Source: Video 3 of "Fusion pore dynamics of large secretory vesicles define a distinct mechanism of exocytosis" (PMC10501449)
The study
The authors film living salivary glands dissected from third-instar Drosophila larvae. The gland cells secrete adhesive "glue" from vesicles several micrometres wide, which fuse with the apical cell surface. The authors ask how the opening between vesicle and surface is controlled, and what actin, myosin II and BAR-domain proteins do in it.

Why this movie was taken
It shows example vesicles from wild-type, untreated glands, as a reference for perturbed glands. Four rows show four separate vesicles; the row labels (FC, KAR w am, KAR w/o am, Stalling) are the authors' class names, with "am" meaning actomyosin. Left column: LifeAct-Ruby (magenta, F-actin, used as indicator of actomyosin). Middle: Glue-GFP (green, vesicle content). Right: merge. Images are super-resolution-processed (SRRF) spinning-disk confocal projections, about 15 to 16 s apart. Clocks (mm:ss) are relative to fusion, in the second frame; rows end at different times (03:44 to 10:08). Scale bars 1 µm.

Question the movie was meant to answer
After fusion in an unperturbed gland, what happens to each vesicle's shape, position, content and F-actin, and does this differ between vesicles?

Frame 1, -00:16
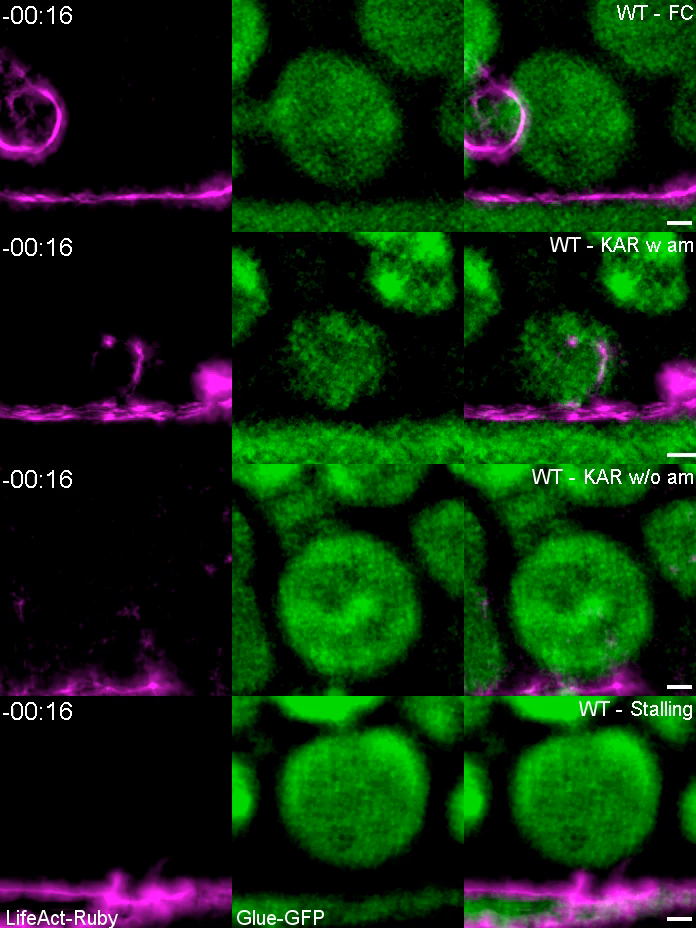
The larval salivary gland cell packs mucin-rich glue into giant vesicles and releases it through pores in its apical membrane. The membrane is marked here by a LifeAct-rich actin cortex, and below it Glue-GFP in the lumen shows that secretion has already begun. In earlier work on this gland, fusion exposes the vesicle membrane to apical lipids and Rho signalling. Formin then builds an actin coat, and myosin II contracts it to squeeze out the viscous cargo. The experiment asks whether every vesicle empties this way, or whether the pore can also widen, reseal or stay open without expulsion. The class names probably stand for full collapse, kiss-and-run and stalling.

Sixteen seconds before fusion, all four vesicles are rounded, glue-filled and about 3–6 µm wide, close to the cortex. None has a complete actin coat, consistent with coat assembly following fusion. In the FC row, a neighbour already wears an F-actin shell around dimmer glue, so it has probably fused and is releasing. In the "KAR w am" row, an actin arc and a spot overlie the vesicle; they may be early assembly or actin from another structure superimposed in the projection. The cortex beneath the stalling vesicle bears short actin protrusions, whose role is unclear. Uneven glue in the third vesicle probably reflects cargo packing.

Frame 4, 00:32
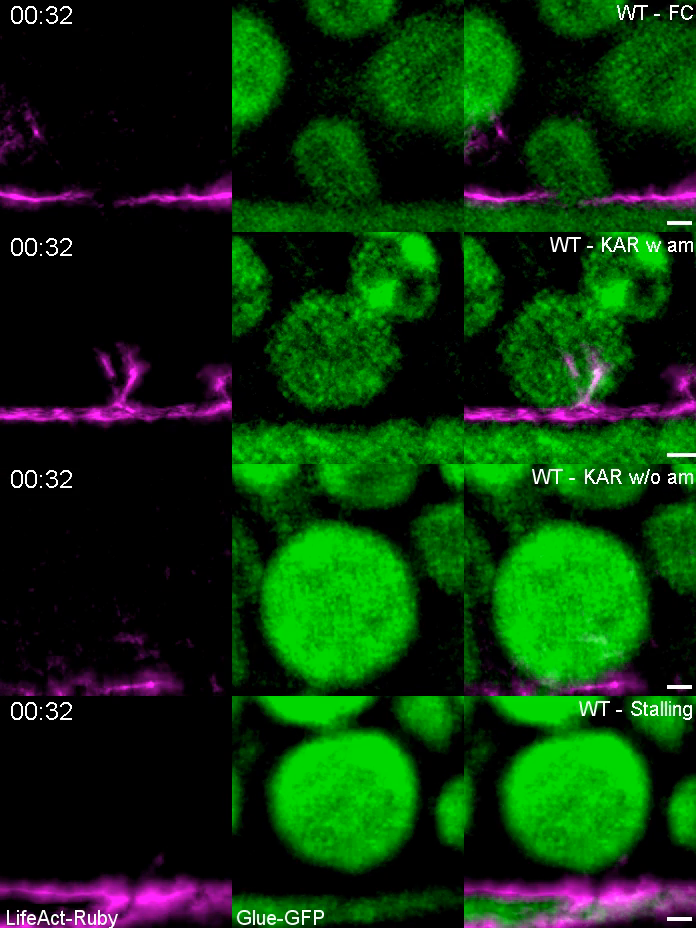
Fusion has produced two early outcomes: rapid emptying in one vesicle, and opening without cargo loss in the other three. At time zero the FC vesicle swells slightly as the cortex parts beneath it and its glue becomes continuous with the lumen. By 32 s its width has fallen from about 5 to 3 µm, with no LifeAct shell visible, so early outflow through this wide pore may be driven by membrane tension or pressure rather than a contracting coat. The neighbour's actin shell breaks down to remnants.

The other three vesicles brighten by about half at fusion, abruptly in "KAR w/o am", where the glue also evens out. Pore opening probably lets acid out and water in, loosening the packed mucin; GFP in acidifying glue granules is known to be quenched (PMC9813115). The "KAR w am" vesicle widens by about half and its brightening fades again by 32 s, which fits swelling and dilution, though movement into focus could contribute. "KAR w/o am" swells too, by about 12% in width. The actin in "KAR w am" becomes a fork rooted in the cortex, not a shell. The stalling vesicle brightens without widening and points toward a faint cleft in the cortex, perhaps its narrow neck.

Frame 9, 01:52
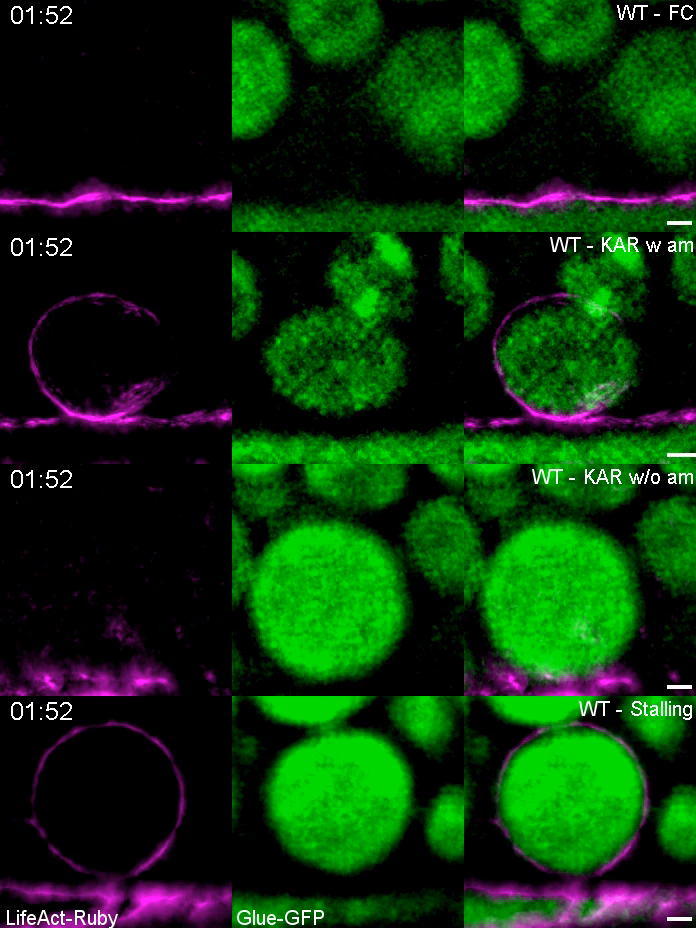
The FC vesicle finishes emptying and merges into the apical surface, while two glue-filled vesicles only now build actin coats. F-actin appears on the FC vesicle in patches from 48 s, when it is already mostly empty, then gathers as a cap over the last remnant at 1:20. This fits actomyosin finishing the collapse rather than starting it. By 1:52 the cortex is continuous again, with only a slight bulge left.

In "KAR w am" the actin fork shrinks before a coat appears at 1:36, so the fork was probably a separate structure and not coat assembly. The coat is incomplete on one side and thickest near the cortex. The vesicle flattens slightly but keeps its glue, perhaps early squeezing against a narrow or closed pore.

The stalling vesicle gains a nearly complete shell between 1:36 and 1:52 without shrinking, so a coat alone does not guarantee expulsion. "KAR w/o am" stays full and uncoated, with only scattered actin near its base.

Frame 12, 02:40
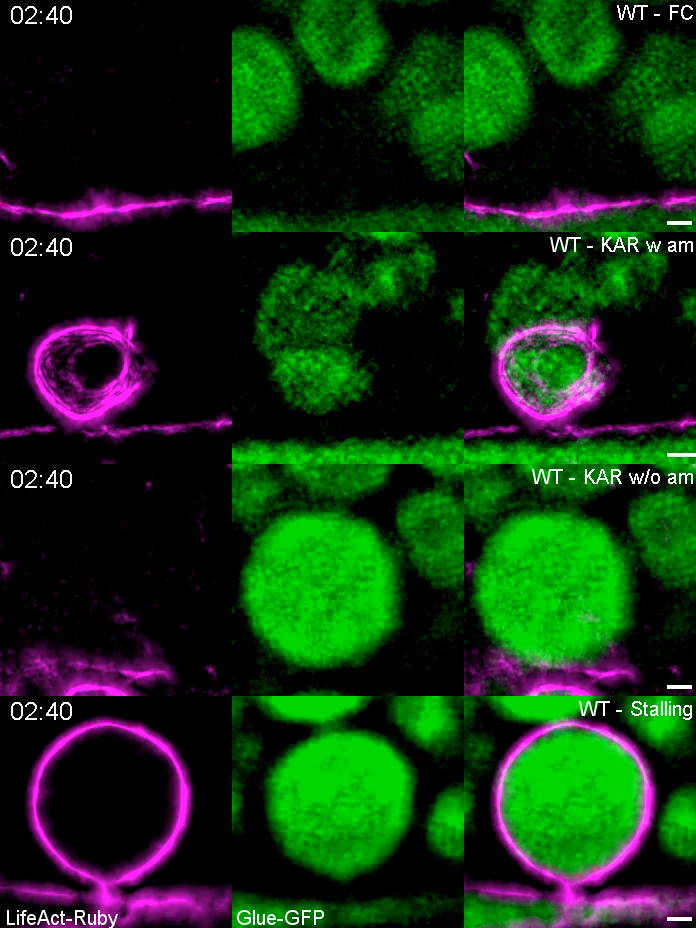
The "KAR w am" vesicle is now squeezing, and its coat probably drives glue out through a pore that stays narrow. The actin coat thickens into bundles all round and contracts, faster after 2:08. The glue profile shrinks from about 5 to 3.5 µm wide or less. It also brightens by roughly 40%, so some compaction or overlap with other glue contributes, but this is too little to account for the lost volume; loss of content fits better, although no plume reaches the lumen. A neighbouring vesicle moves into the freed space. Unlike in full collapse, the shell stays closed and pulls in from the cortex, leaving only a short actin link. This makes the closed pore suggested earlier less likely while it shrinks; whether it has since sealed is unclear.

The stalling vesicle's coat becomes dense and continuous by 2:24, joined to the cortex by an actin-rich stalk, probably around the neck. Its volume holds, so dense F-actin is not enough for expulsion; myosin activity or pore resistance may differ.

"KAR w/o am" stays full and uncoated. It moves inward by about half a micrometre, but the cortex and the neighbouring vesicles move with it as an actin-rimmed glue body rises beneath, so an active retreat from the membrane cannot be separated from a push on the whole region. The FC site stays flat.

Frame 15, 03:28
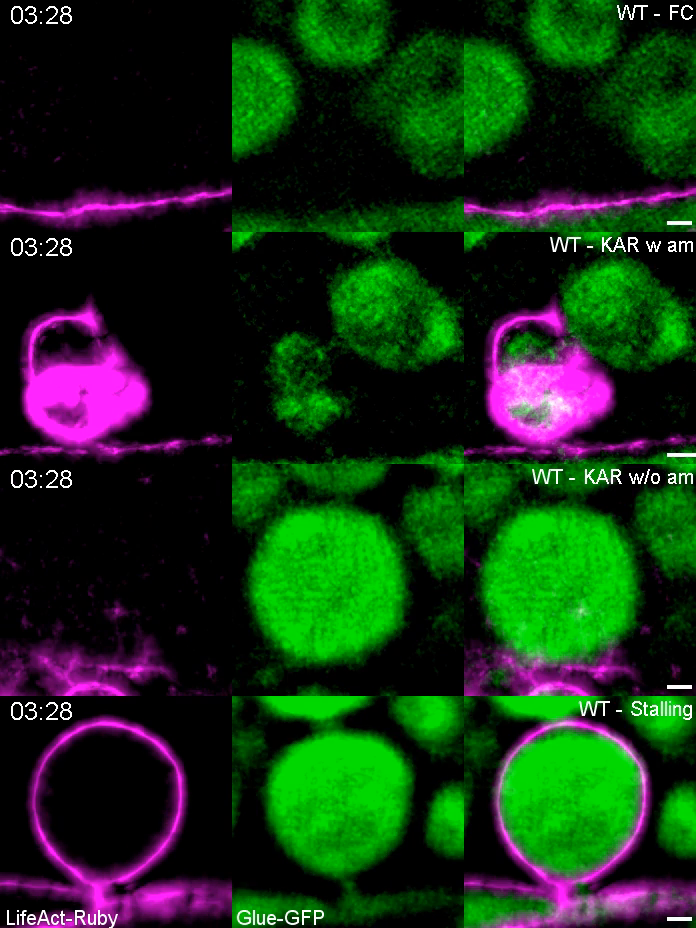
The squeezing vesicle in "KAR w am" may now be draining a neighbour as well, by compound fusion. F-actin fragments appear on the vesicle that moved in above it at 2:56. By 3:12 they form an arc over its free side, joined to the first coat, and its glue shrinks from roughly 3.5 to 2 µm wide. The first coat meanwhile condenses into a dense mass around little remaining glue. Since neither compartment gains the volume the other loses, an outlet to the lumen was probably still open, so sealing is not yet shown. Independent fusion of the neighbour outside this plane is a serious alternative: earlier work on untreated glands saw no compound exocytosis, and F-actin coats seemed to prevent it (PMC4686765).

The stalling vesicle shows its connection: from 3:12 a thin Glue-GFP thread spans from its tip to the lumen just beside the actin stalk, and it is brighter at 3:28, supporting a narrow, open neck. The vesicle tapers toward it, but its glue volume barely changes, so stalling here does not look like a sealed pore.

"KAR w/o am" stays full and uncoated, and the FC site stays flat.

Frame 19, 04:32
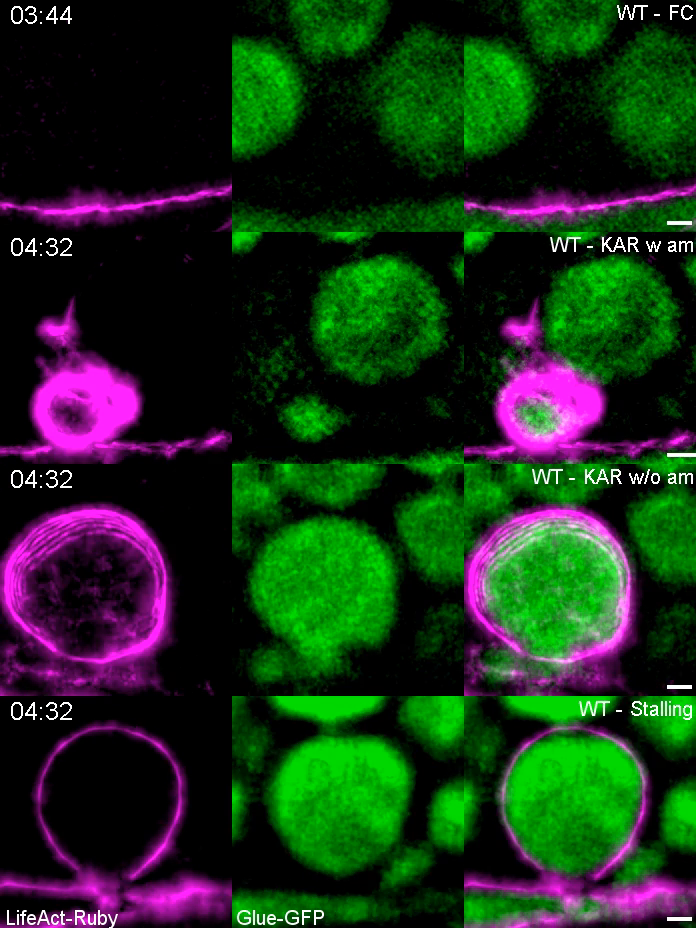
The "KAR w/o am" vesicle recruits actin after all, about four minutes after its recorded fusion, and a second swelling comes just before. At 03:44 it widens by about 5% while its glue dims by a tenth, as dilution of a constant cargo would do. F-actin speckles outline it at 04:00, join into a shell by 04:16 and form a dense coat by 04:32. In earlier work actin follows pore opening by about a minute (PMC4686765), so the first pore probably closed and a second fusion triggered this coat; renewed widening of, or delayed signalling at, a persistent pore is also possible. Its glue then narrows slightly as a tongue extends toward the apical surface, so release may be starting. The nested actin lines could be folds or shell movement blurred by projection and SRRF.

In "KAR w am", the neighbour's glue nearly disappears and its actin arc collapses into a remnant. The first coat thins, but about 2 µm of glue remains, so contraction has slowed before complete emptying.

The stalling vesicle's coat loses nearly half its F-actin signal and opens at the neck while the cortex stays bright, and the coat narrows by about 4%. The glue thread is gone by 03:44, so the neck either closed or left the imaged volume. A separate small glue body appears outside the coat to one side and moves inward along the flank; it is probably a small granule rather than the thread. The FC recording has ended.

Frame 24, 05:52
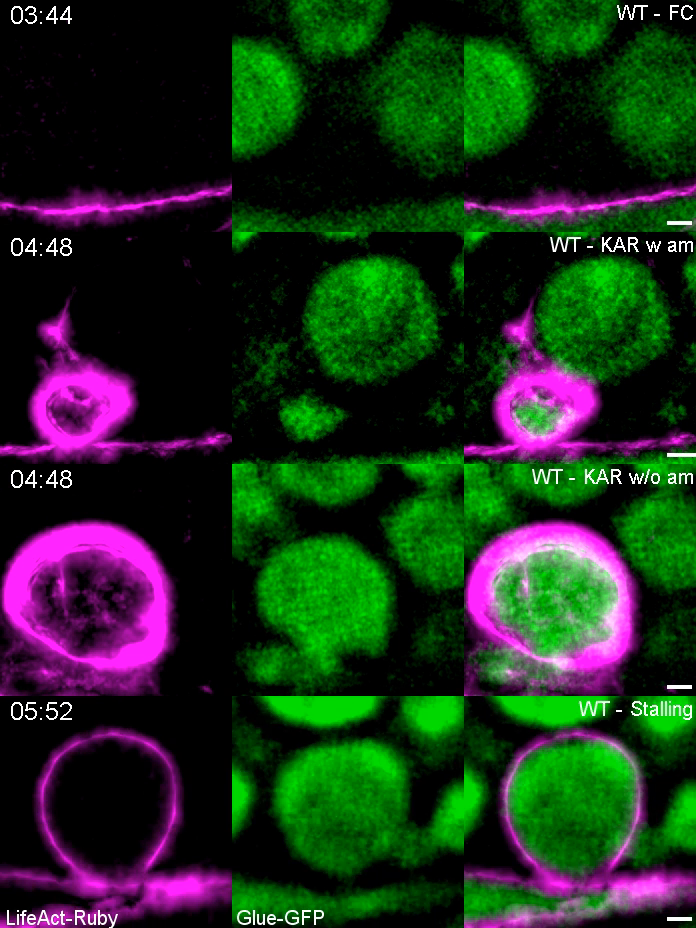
The "KAR w/o am" vesicle now contracts, suggesting that its late coat can generate force. Between 04:32 and 04:48 the separate actin lines merge into a broad, dense shell. The glue narrows from about 6 to 5.5 µm and loses height, its edge becoming scalloped as if the membrane buckles under the coat. The glue tongue still points toward the apical surface, where a neighbouring glue patch grows, so some content is probably leaving there, but the recording ends before emptying and the pore itself is not resolved.

"KAR w am" also ends at 04:48, with a glue remnant about 2 µm wide inside a dense coat beside a continuous cortex. Incomplete release is clear; resealing is plausible but not shown.

The stalling vesicle begins to lose glue signal in earnest: its coat narrows by about 6% by 05:52 while the glue dims by roughly a quarter. The lumenal glue and the surrounding vesicles do not dim in step, so slow leakage or dilution through a narrow neck fits better than bleaching; re-acidification behind a closed pore would also quench GFP. A faint glue strand is again present at the neck by 05:52, favouring an opening. Its coat regains some F-actin from 05:20 and again reaches the cortex on both sides, so tethering persists without effective expulsion.

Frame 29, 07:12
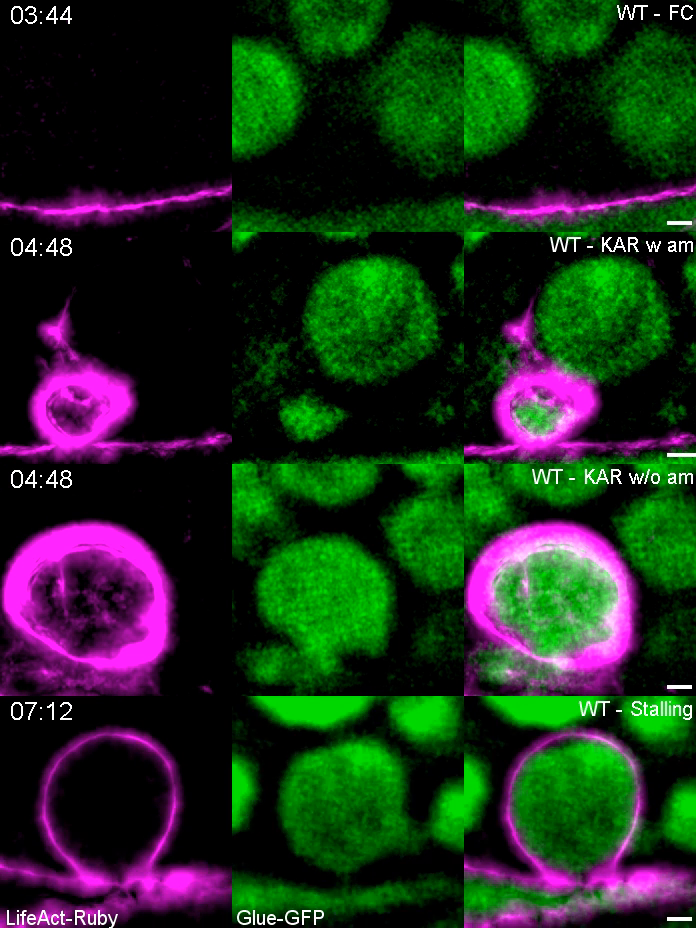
The stalling vesicle remains tethered to the apical surface and is still losing glue signal slowly, so this looks like a long-lived but inefficient opening. Over 80 s its coat narrows only slightly, from about 5.3 to 5.2 µm, with no rapid squeezing phase. The glue dims by a further 15% and now stands at about half its level at 03:28, while the lumenal glue next to it keeps its brightness and neighbouring vesicles dim little. That favours slow leakage, dilution by lumenal fluid or re-acidification over bleaching, though many of those neighbours are close to saturation. The vesicle's glue is now nearly as dim as the lumen's, as exchange across an open neck would produce.

The F-actin coat persists as a thin, smooth shell that tapers to the cortex, without the thickening or buckling seen in the contracting vesicles. It probably supports the membrane under too little myosin-driven tension to push viscous glue quickly through the neck. A very faint Glue-GFP strand at the neck comes and goes and is clearest at 07:12, modest support for a narrow pore; fluid flow through it is not shown. The other three recordings have ended.

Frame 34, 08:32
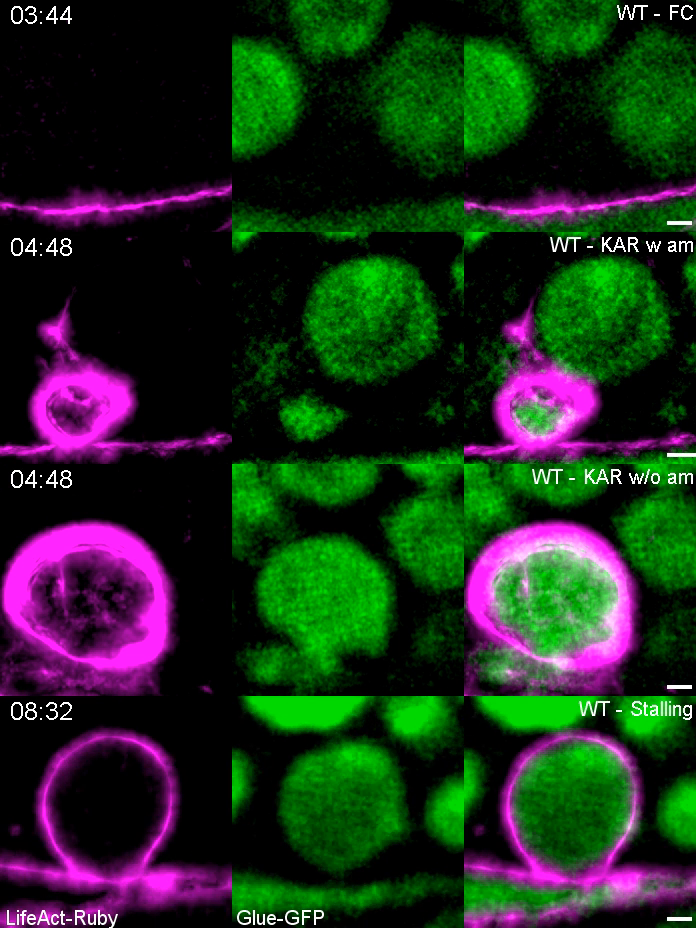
The stalling vesicle is approaching a near-steady state. It stays filled and attached to the apical surface more than eight minutes after fusion, over four times as long as the FC vesicle took to empty. Over these 80 s its coat narrows only from about 5.2 to 5.1 µm and its glue dims by about a tenth, so loss has slowed but not stopped. The glue now matches the brightness of the lumen beside it, which could be why it levels off: an open neck would let the two equilibrate. The thin lumen and the projection make that match only suggestive.

The actin coat stays smooth and brightens modestly while the cortex does not, without buckling or squeezing. Probably filament turnover maintains it while its tension is too low, or the neck's resistance too high, to move viscous glue fast. By 08:32 F-actin spans the vesicle base more continuously, and the faint glue strand flickers: traces at 07:44 and 08:32, none at 08:16. The neck may open and close, or shift within the projected volume; overlapping cortex could look the same, so the pore's state remains open.

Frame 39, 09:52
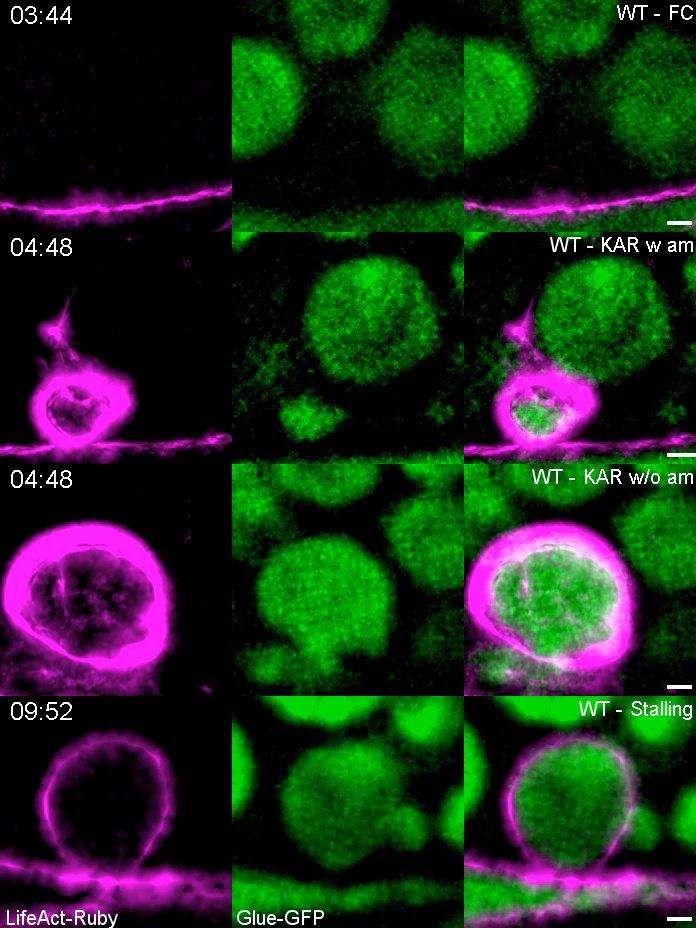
The stalling vesicle loses F-actin again without having squeezed out its glue, so its coat is probably disassembling faster than it is renewed. From about 09:04 the smooth LifeAct outline turns fainter and ragged, most clearly on the free side, where it loses about a third of its signal, while the apical cortex dims only by about a tenth. That contrast makes bleaching an unlikely sole cause, although neighbouring vesicles also shift, so some focus drift is possible. The outline narrows slowly from about 5.1 to 4.9 µm and the glue holds at the lumen's brightness, so this weakening neither follows emptying nor lets the vesicle collapse. Falling Rho–formin signalling could explain it, but is not measured here.

A glue-filled body about 1.5 µm wide gradually appears against the vesicle's flank, outside the coat and without its own actin shell. It is probably a small unfused granule moving into view; a bulge through the thinning coat, or fusion with the stalled vesicle, is not excluded. A faint glue strand at the neck at 09:04 fades by 09:52, so the pore's state remains unresolved.

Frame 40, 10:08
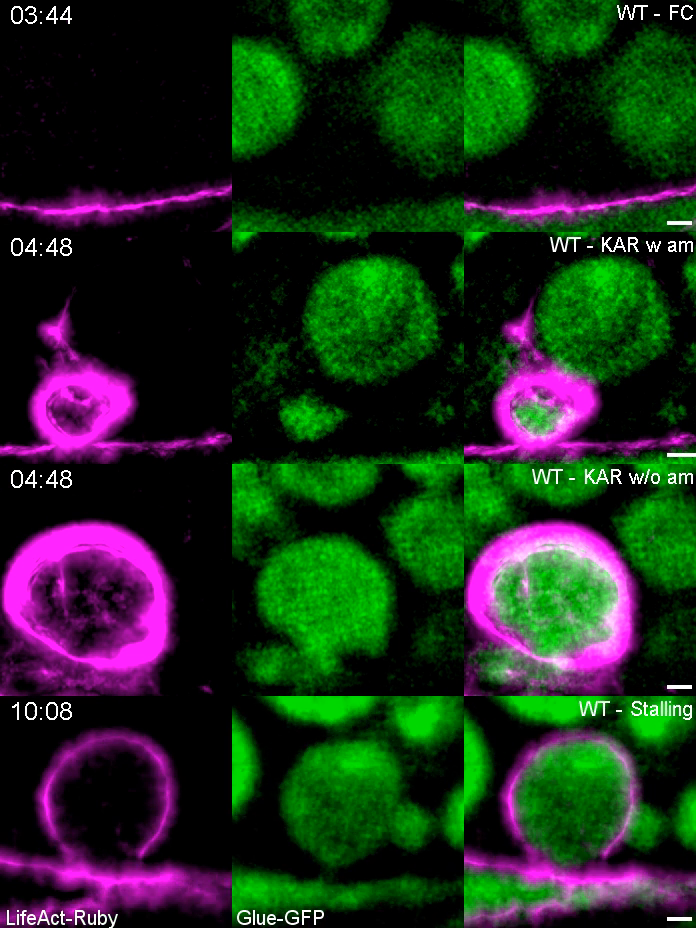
The stalling vesicle ends the recording still filled and attached to the apical surface, ten minutes after fusion. In these last 16 s its F-actin outline keeps its size and looks slightly smoother and brighter, so the coat loss suggested earlier has not progressed; part of that raggedness may have been focus or SRRF fluctuation. The shell still tapers open toward the cortex, and a faint glue strand again spans from its tip to the lumen, so the neck may still open intermittently, though one frame cannot prove it. A brighter patch within the glue probably reflects uneven cargo or an overlapping vesicle. The small glue body on its flank stays separate and uncoated.

Across the four vesicles, fusion alone does not fix the outcome: one emptied and merged with the surface, two contracted under dense coats without finishing on film, and one shrank slowly inside a thin coat. That last vesicle's coat went from about 6.0 to 4.9 µm wide, over 40% of the volume if it stayed round, and its glue signal halved, so stalling here is inefficient release or dilution rather than full retention. Pore width and contractile force probably jointly decide the outcome, though neither was measured directly.

